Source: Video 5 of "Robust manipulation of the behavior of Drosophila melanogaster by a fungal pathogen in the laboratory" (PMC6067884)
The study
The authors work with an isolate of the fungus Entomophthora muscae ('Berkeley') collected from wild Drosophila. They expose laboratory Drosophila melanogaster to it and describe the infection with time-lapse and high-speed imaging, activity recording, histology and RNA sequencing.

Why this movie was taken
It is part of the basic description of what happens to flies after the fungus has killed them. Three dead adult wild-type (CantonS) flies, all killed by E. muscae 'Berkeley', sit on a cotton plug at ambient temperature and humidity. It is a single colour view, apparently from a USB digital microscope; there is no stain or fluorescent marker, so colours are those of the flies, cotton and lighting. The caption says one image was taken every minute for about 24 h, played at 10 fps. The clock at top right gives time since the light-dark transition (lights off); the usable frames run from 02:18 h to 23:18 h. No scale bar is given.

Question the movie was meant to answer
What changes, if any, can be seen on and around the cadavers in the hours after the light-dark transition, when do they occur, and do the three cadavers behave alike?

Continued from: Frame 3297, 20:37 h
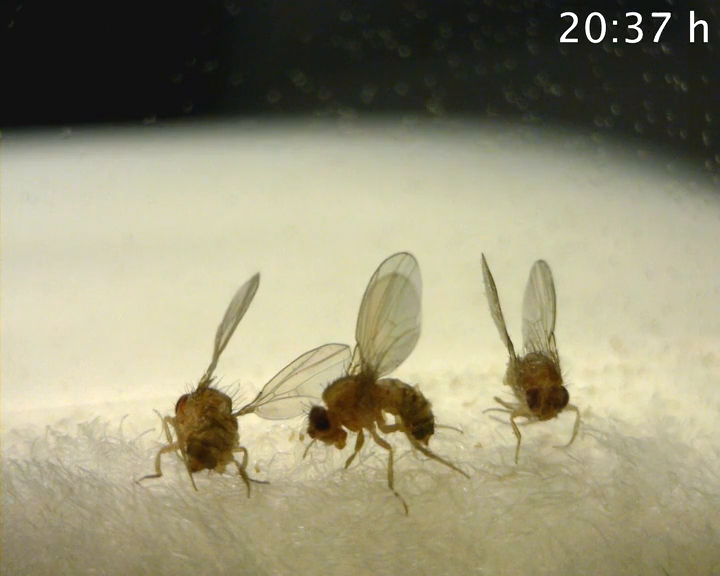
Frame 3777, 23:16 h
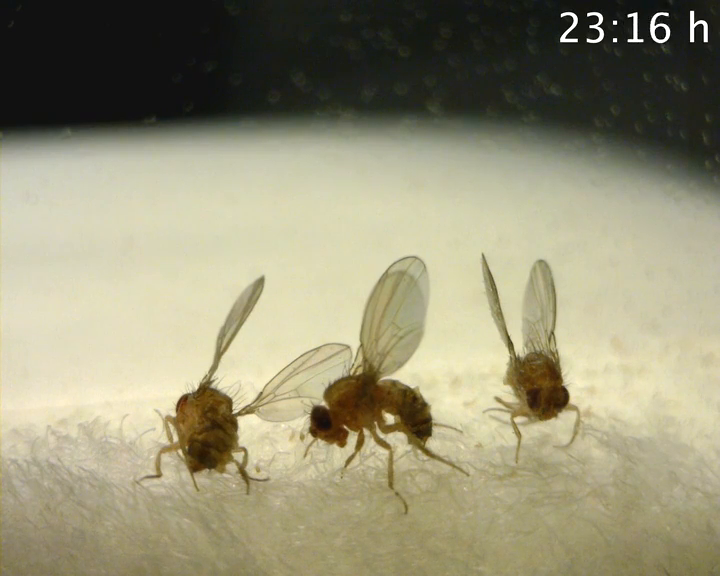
The cadavers are close to a dry, stable end state, and the fungus shows no renewed outgrowth. The side-on fly's abdomen shrinks only a little more, the facing-away fly's abdomen hardly changes, and the forward-facing fly is essentially unchanged. The out-of-focus spots gain no convincing newcomers, so discharge has probably ended, though a few late conidia could be missed. The side-on fly's head now holds its raised position, while its overlapping wings tilt slightly further rearward and the facing-away fly's upper wing leans a little toward its neighbour; both movements are slow and fit residual drying at the hinges.

Over the whole recording, the three cadavers followed a similar course: conidiophores probably emerged between about 03:45 and 04:30 h after lights-off, discharge probably began near 5 h, slowed after about 07:30 h and was last evident near 12:15 h, and the bodies then collapsed. The side-on fly visibly led. A single burst fits a fungus that spends its finite store once, although the loss of moisture could also have ended it.

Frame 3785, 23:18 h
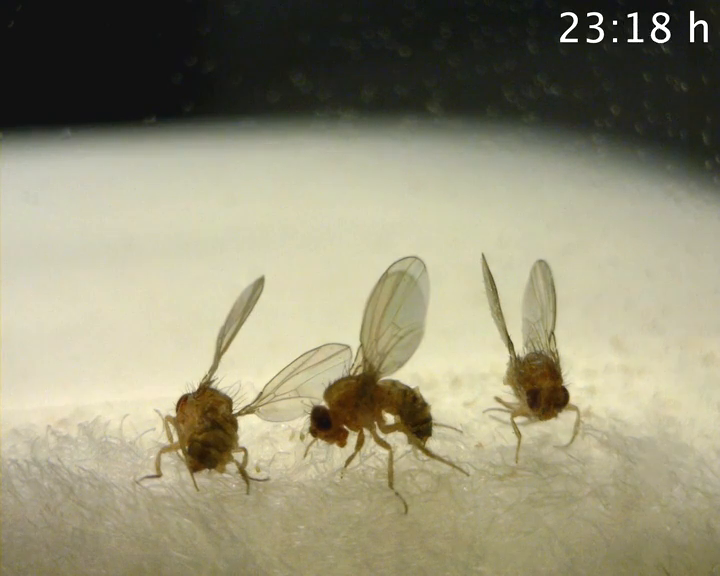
The cadavers and the fungus show no visible change over these last two minutes. All three flies keep the same wing angles, leg stance and shrunken brown abdomens, no new conidiophores emerge between the tergites, and the out-of-focus spots keep their places. The slow wing tilting seen over the previous hours is too slight to register in so short a time, so this stillness does not show that drying has stopped. Nor does it rule out an occasional late conidium.

The tan specks on the cotton near the side-on and forward-facing flies say nothing about discharge, because the same ones were already there at 02:18 h, before any outgrowth. The better evidence that conidia left these bodies is the field of out-of-focus spots and the specks caught on wings, both of which appeared only after the conidiophores emerged. The bodies remain as largely emptied husks.

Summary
Entomophthora muscae turns fly tissue into fungal cells, then sends conidiophores through the soft membranes between abdominal plates and fires conidia by turgor (known from other work). From 02:18 to 03:16 h the fungus stays enclosed in three full, banded abdomens with raised wings. Pale bulges appear on the side-on fly from about 03:45 h, and all three cadavers show probable outgrowth by about 04:30 h. The conidiophore layer then spreads and swells, nearly hiding many tergites by 07:05 h. Out-of-focus spots, probably conidia stuck to a clear surface, appear from about 05:00 h, increase fastest at roughly 06:00–07:30 h, then slow; the last clear arrivals are near 11:40 and 12:15 h. The side-on abdomen is already shrinking by about 08 h, while discharge continues. By 15:17 h the bodies are brown and partly collapsed, and by 23:18 h they are shrivelled, with almost no conidiophore crest left. Spent cytoplasm and water loss probably both contribute. House flies killed by E. muscae were described in 1855 as following the same course: rising white bands, dusting, then drying and shrinking (PMC8588673). Wings move for many hours, and two heads lift as well, probably passively.

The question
The movie answers this partly: clearly for outgrowth and collapse, less so for discharge. Comparing 02:44 with 07:05 h shows pale conidiophore growth swelling between the abdominal plates; 15:17 and 23:18 h show its collapse. Growth starts between about 03:45 and 04:30 h, and probable conidia accumulate mainly from 05:00 to 10:00 h. New spots appear abruptly at full size and stay put, which favours conidia over condensation. The cadavers share one fungal sequence, staggered by less than an hour with the side-on fly first, although the forward-facing fly's abdomen is mostly hidden. They differ in later skeletal movement. Single conidia and their sources cannot be resolved, and late spots could be secondary conidia. Tan specks on the cotton were there from the start and are not evidence of discharge.

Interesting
1. Dead flies' wings and heads move for hours, sometimes reversing: the side-on wings tilt headward by 07:05 h and rearward by 23:18 h. The forward-facing fly's head and wings shift together at about 11–13 h, the side-on fly's mainly at 14–20 h, although that fly led in sporulation. The movement is certain, the cause is not; whole-thorax drying is likely for the late phase. Compare uninfected, freshly killed flies and infected cadavers at controlled humidity, with micro-CT.

2. Probable conidia collect unevenly at first, with fewer on the facing-away fly's side at 07:05 h, although the background there is darker and the difference lessens later. Body orientation may aim discharge, since the exposed back faces differently in each fly. Confidence is low, because air flow or surface distance could do the same. Rotate single cadavers beneath coverslips and map the landings.

3. The eyes darken from red at 02:18 h to brown-black by 07:05 h in the side-on and forward-facing flies; the side-on eye loses about a quarter of its red signal while its thorax and the cotton stay constant. This could mean retinal breakdown, fungal invasion of the head, or ordinary post-mortem pigment change. I am fairly sure of the darkening, not its cause. Section heads over time alongside uninfected dead controls.

